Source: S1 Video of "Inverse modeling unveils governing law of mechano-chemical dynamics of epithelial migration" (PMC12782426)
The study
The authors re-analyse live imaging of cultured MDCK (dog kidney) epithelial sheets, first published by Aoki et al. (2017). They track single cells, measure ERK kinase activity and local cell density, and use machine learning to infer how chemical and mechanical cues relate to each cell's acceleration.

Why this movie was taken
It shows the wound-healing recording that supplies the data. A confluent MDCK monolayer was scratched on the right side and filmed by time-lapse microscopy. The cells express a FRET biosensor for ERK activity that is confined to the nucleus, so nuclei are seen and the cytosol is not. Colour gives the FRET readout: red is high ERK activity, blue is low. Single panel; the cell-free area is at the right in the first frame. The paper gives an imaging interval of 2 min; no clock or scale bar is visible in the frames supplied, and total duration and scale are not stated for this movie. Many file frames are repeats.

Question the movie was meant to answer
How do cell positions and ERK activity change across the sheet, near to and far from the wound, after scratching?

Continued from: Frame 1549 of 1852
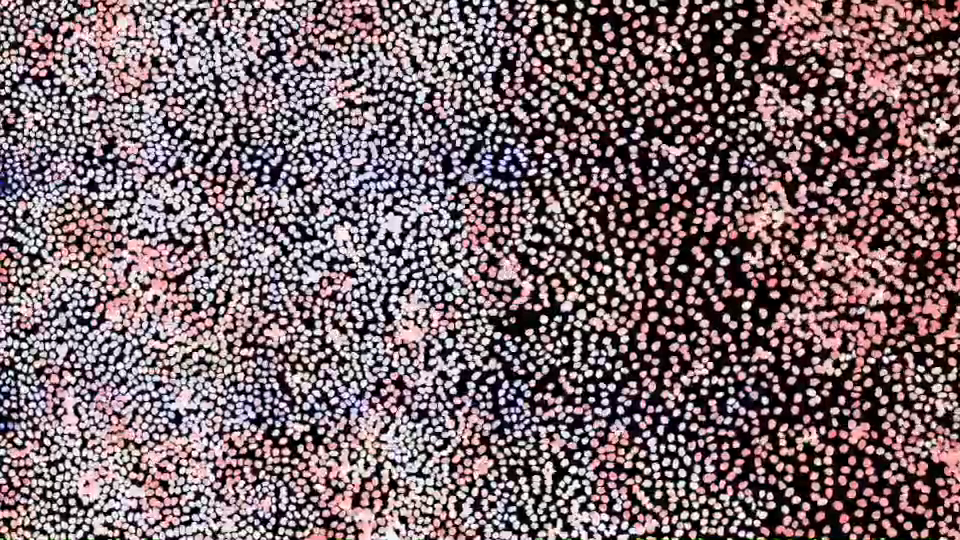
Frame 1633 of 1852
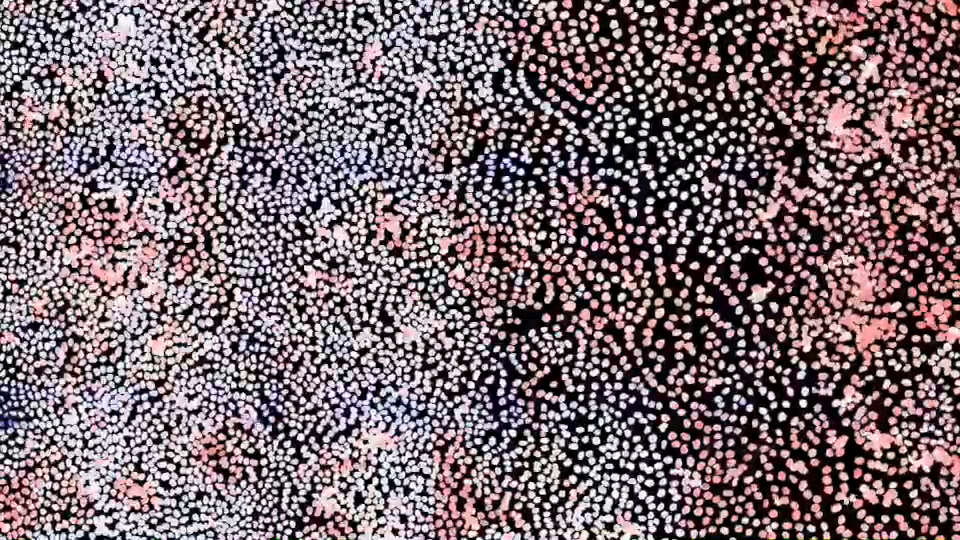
A clear ERK wave has crossed the lower sheet. A narrow active band, only a few cells deep, moved inward from the spread cells into the crowded sheet by nearly twenty nuclear widths, while the cells it passed moved less than one width the other way. Cells behind it dimmed soon afterwards, so each row fired briefly and recovered. This is the row-to-row relay expected if contracting cells stretch the next row and activate EGFR–ERK signalling. Behind it, a second band began to leave the wound-side zone late in the interval.

At mid-height, activity also entered the crowded sheet: the small active group at the inner limit grew into a patch several rows deep, with little change in cell spacing. Spread cells between it and the wound side first dimmed broadly. Those at mid-height then brightened again late, whereas a trough higher up stayed at intermediate activity with its nuclei still far apart, again favouring feedback or adaptation over recrowding.

Wound-side cells remained active and gathered into two new compact clumps, both strongly active. Such gathering therefore recurs where ERK is sustained, as contraction could produce, although converging traffic would look similar.

Deep clusters faded and reappeared nearby without joining the zone, so local firing continues independently.

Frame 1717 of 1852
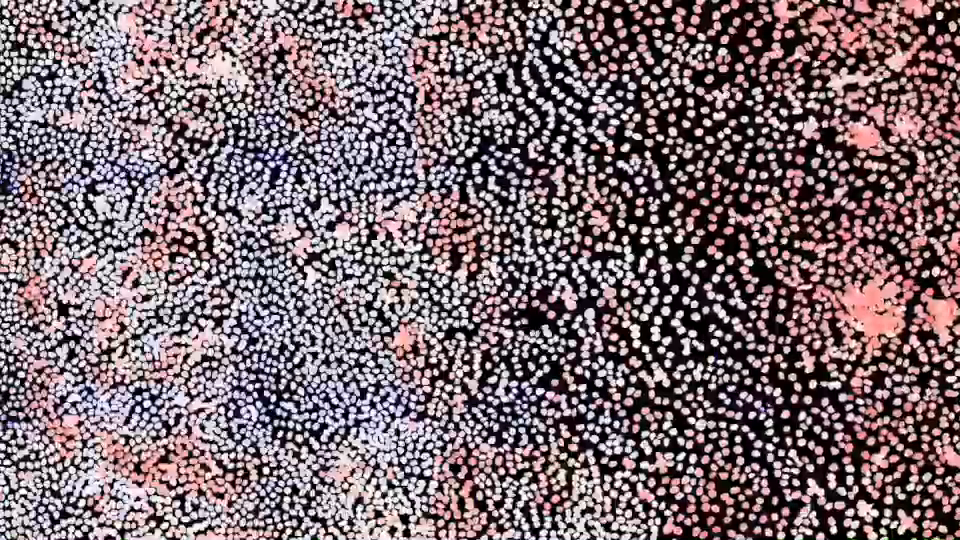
ERK waves are moving inward at all heights, and the cells they crossed are recovering. In the lower sheet, the second active band left the wound-side zone and travelled about thirty nuclear widths, through the spread cells and into the crowded sheet, while the band ahead of it faded. In the upper sheet, spread cells brightened and then dimmed as a strip several rows deeper became active. That strip kept moving inward across the crowded sheet, so it is a travelling crest. Cell spacing there changed little, so activation does not require marked loosening. At mid-height, the patch that had entered the crowded sheet shrank to a narrow group at its inner edge, while the spread cells on its wound side fell to intermediate activity without recrowding, again favouring feedback or adaptation.

Mid-interval, mid-height spread cells next to the wound-side zone brightened, then largely faded. This may be a further rise that weakened before reaching the inner crest.

Two adjacent wound-side clumps merged into one compact, strongly active cluster, while a third tightened as its outer cells dispersed. Sustained ERK could drive that contraction, but converging traffic remains possible.

Crowded cells ahead of the crests became more uniformly low, whereas deeper clusters faded or arose elsewhere, so the waves do not cross the whole sheet.

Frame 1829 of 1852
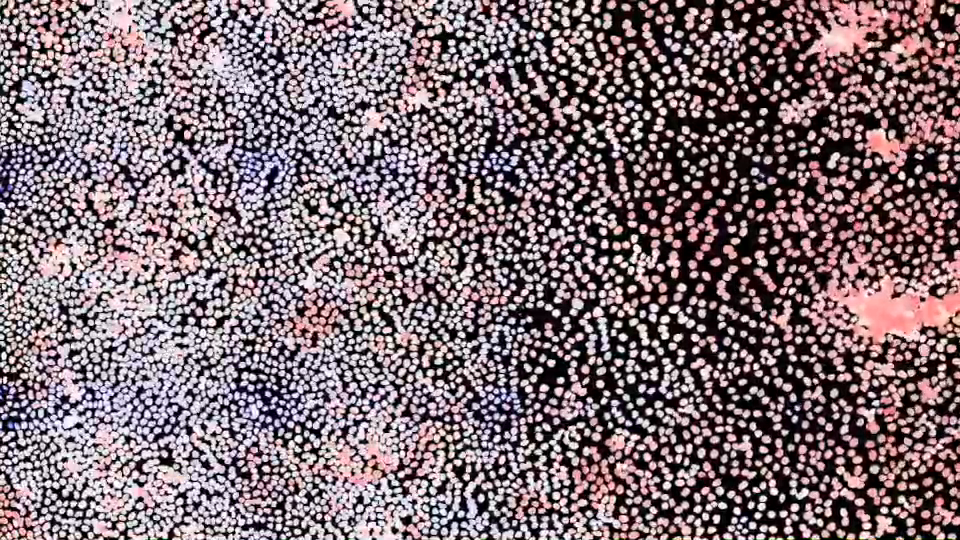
Another ERK rise has flared and largely subsided in the spread cells while the crests ahead of it run out in the crowded sheet. At mid-height, intermediate spread cells became active together over a broad area next to the wound-side zone, peaked before frame 1800, and then faded. The inner rows returned to their earlier level and only the outer ones stayed partly active. They switched on too nearly together to show a direction. A higher patch dimmed without recrowding.

The upper crest moved several rows further into the crowded sheet, then broke into small active groups, and the lower crest also weakened as it went deeper. The relay therefore probably fails where cells are packed and less easily stretched. A weaker rise followed in the lower spread cells, outer rows before inner ones. Crowded cells now extend nearer the wound in the lower sheet, suggesting that followers are catching up and some of the spread zone is refilling.

The large wound-side clump has joined its neighbour near the field edge and still reads as strongly active, although its nuclei can no longer be told apart. Contraction or converging traffic could have produced it. Most deep clusters faded toward intermediate activity, though a few small groups fired locally.

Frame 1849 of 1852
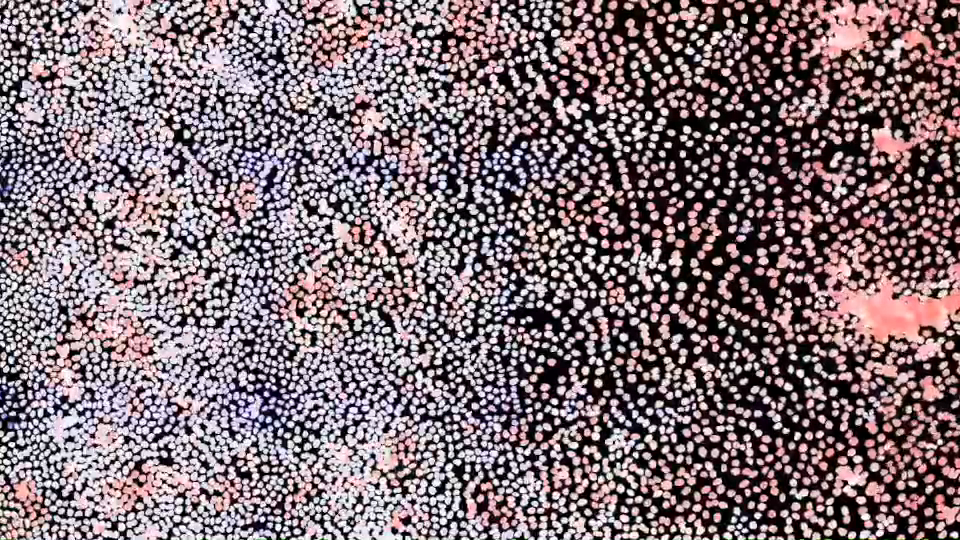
The system has changed little in this short step. Upper spread cells became slightly more active across many rows, back to where the crowded cells begin, while mid-height spread cells dipped and partly recovered. Spacing barely changed, so cells that had dimmed can regain activity without first spreading further, as expected if negative feedback wears off. The change is small and nearly simultaneous, so I cannot call it a new wave or give it a direction. In the lower sheet, the strong patch at the inner limit dimmed while weaker activity appeared a few rows deeper, consistent with a fading relay.

In the crowded sheet at mid-height, a compact active group widened into a looser patch, while other groups faded and new ones lit up elsewhere. This looks like local firing that recruits neighbours, perhaps through EGFR ligands, rather than an edge-driven rise arriving.

The large wound-side clump stayed strongly active and kept its form, so its contraction or cell traffic is near balance. The recording thus ends with repeated pulses near the wound and independent bursts deep in the sheet.

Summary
MDCK cells close a wound as a connected sheet. In other work, leaders stretch followers, stretch promotes EGFR–ERK signalling, and ERK-driven contraction stretches the next row, so multiple ERK waves run from leaders to followers [PMC8548211]. The file repeats frames, so I give frame numbers rather than elapsed time.

At frame 1 the cut edge was crowded and ERK activity patchy. Activity then fell and rebounded across the whole sheet together by about frame 95, probably an acute response or an imaging change. By 181 the sheet was advancing. By 277 an ERK-active band many cells deep lined the wound, and through 361–445 it widened inward while cells moved outward and spread. From 529 to 613 its middle dimmed without recrowding, which favours negative feedback or adaptation. The front had mostly left the field by 613. A second, slower crest moved inward at about 1021–1450. From about 1400, shorter pulses followed in the spread cells, roughly 120–150 frames apart at mid-height, and narrow bands ran inward through the lower sheet (1501–1780) and upper sheet (1650–1773). Deep cells fired in local, shifting bursts throughout, against a background that became denser and lower in ERK.

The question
The movie largely answers this. Near the wound, cells moved toward the gap, spread apart and kept ERK activity higher. Activity repeatedly spread against the direction of migration, so it was relayed between cells. The clearest cases are frames 277–529, 1137–1405 and the lower sheet at 1533–1717, where bands crossed twenty to thirty nuclear widths while the cells they passed hardly moved. Movement spread inward too: at 1151–1451, rows sped up toward the wound as the crest reached them and slowed after it passed. Rows ahead of that crest were stretching and rows behind were slightly compressing, as expected if stretch leads each row's ERK peak. Far from the wound, cells barely moved, became crowded and had mostly low ERK activity, with bursts that did not come from the edge. Waves in random directions far from leaders are also reported elsewhere [PMC8548211].

The movie does not show waves crossing the whole sheet; they fade in crowded cells. Some broad rises near the wound were nearly simultaneous. The file renews its colour about every 30 frames, so faster steps have no readable direction. Fixed low patches at tile overlaps are not signalling domains. The stretch pattern is an average over many rows, so it does not prove cause.

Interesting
1. Deep cells became about half again as dense between frames 1 and 1849, while hardly moving, and their ERK activity fell. Proliferation without export is likely, with crowding damping EGFR signalling. I am confident of the crowding, less so of the cause. Track divisions, then block proliferation and compare ERK at matched density.

2. Wound-side cells gathered into reversible clumps that read as ERK-active, ending in a large one at 1849. This could be contraction, converging traffic or cells piling up; overlapping nuclei may also distort the ratio. The clumps are clear, their cause is not. Use confocal depth imaging and myosin reporters, and inhibit MEK or ROCK as a clump forms.

3. Spread cells at mid-height fired at about frames 1397, 1517, 1637 and 1789 without recrowding between, suggesting an excitable state with a temporary refractory period. I am fairly sure of the repeats, less so of the mechanism. Deliver optogenetic ERK pulses at varied intervals, with and without stretch, and measure recovery.

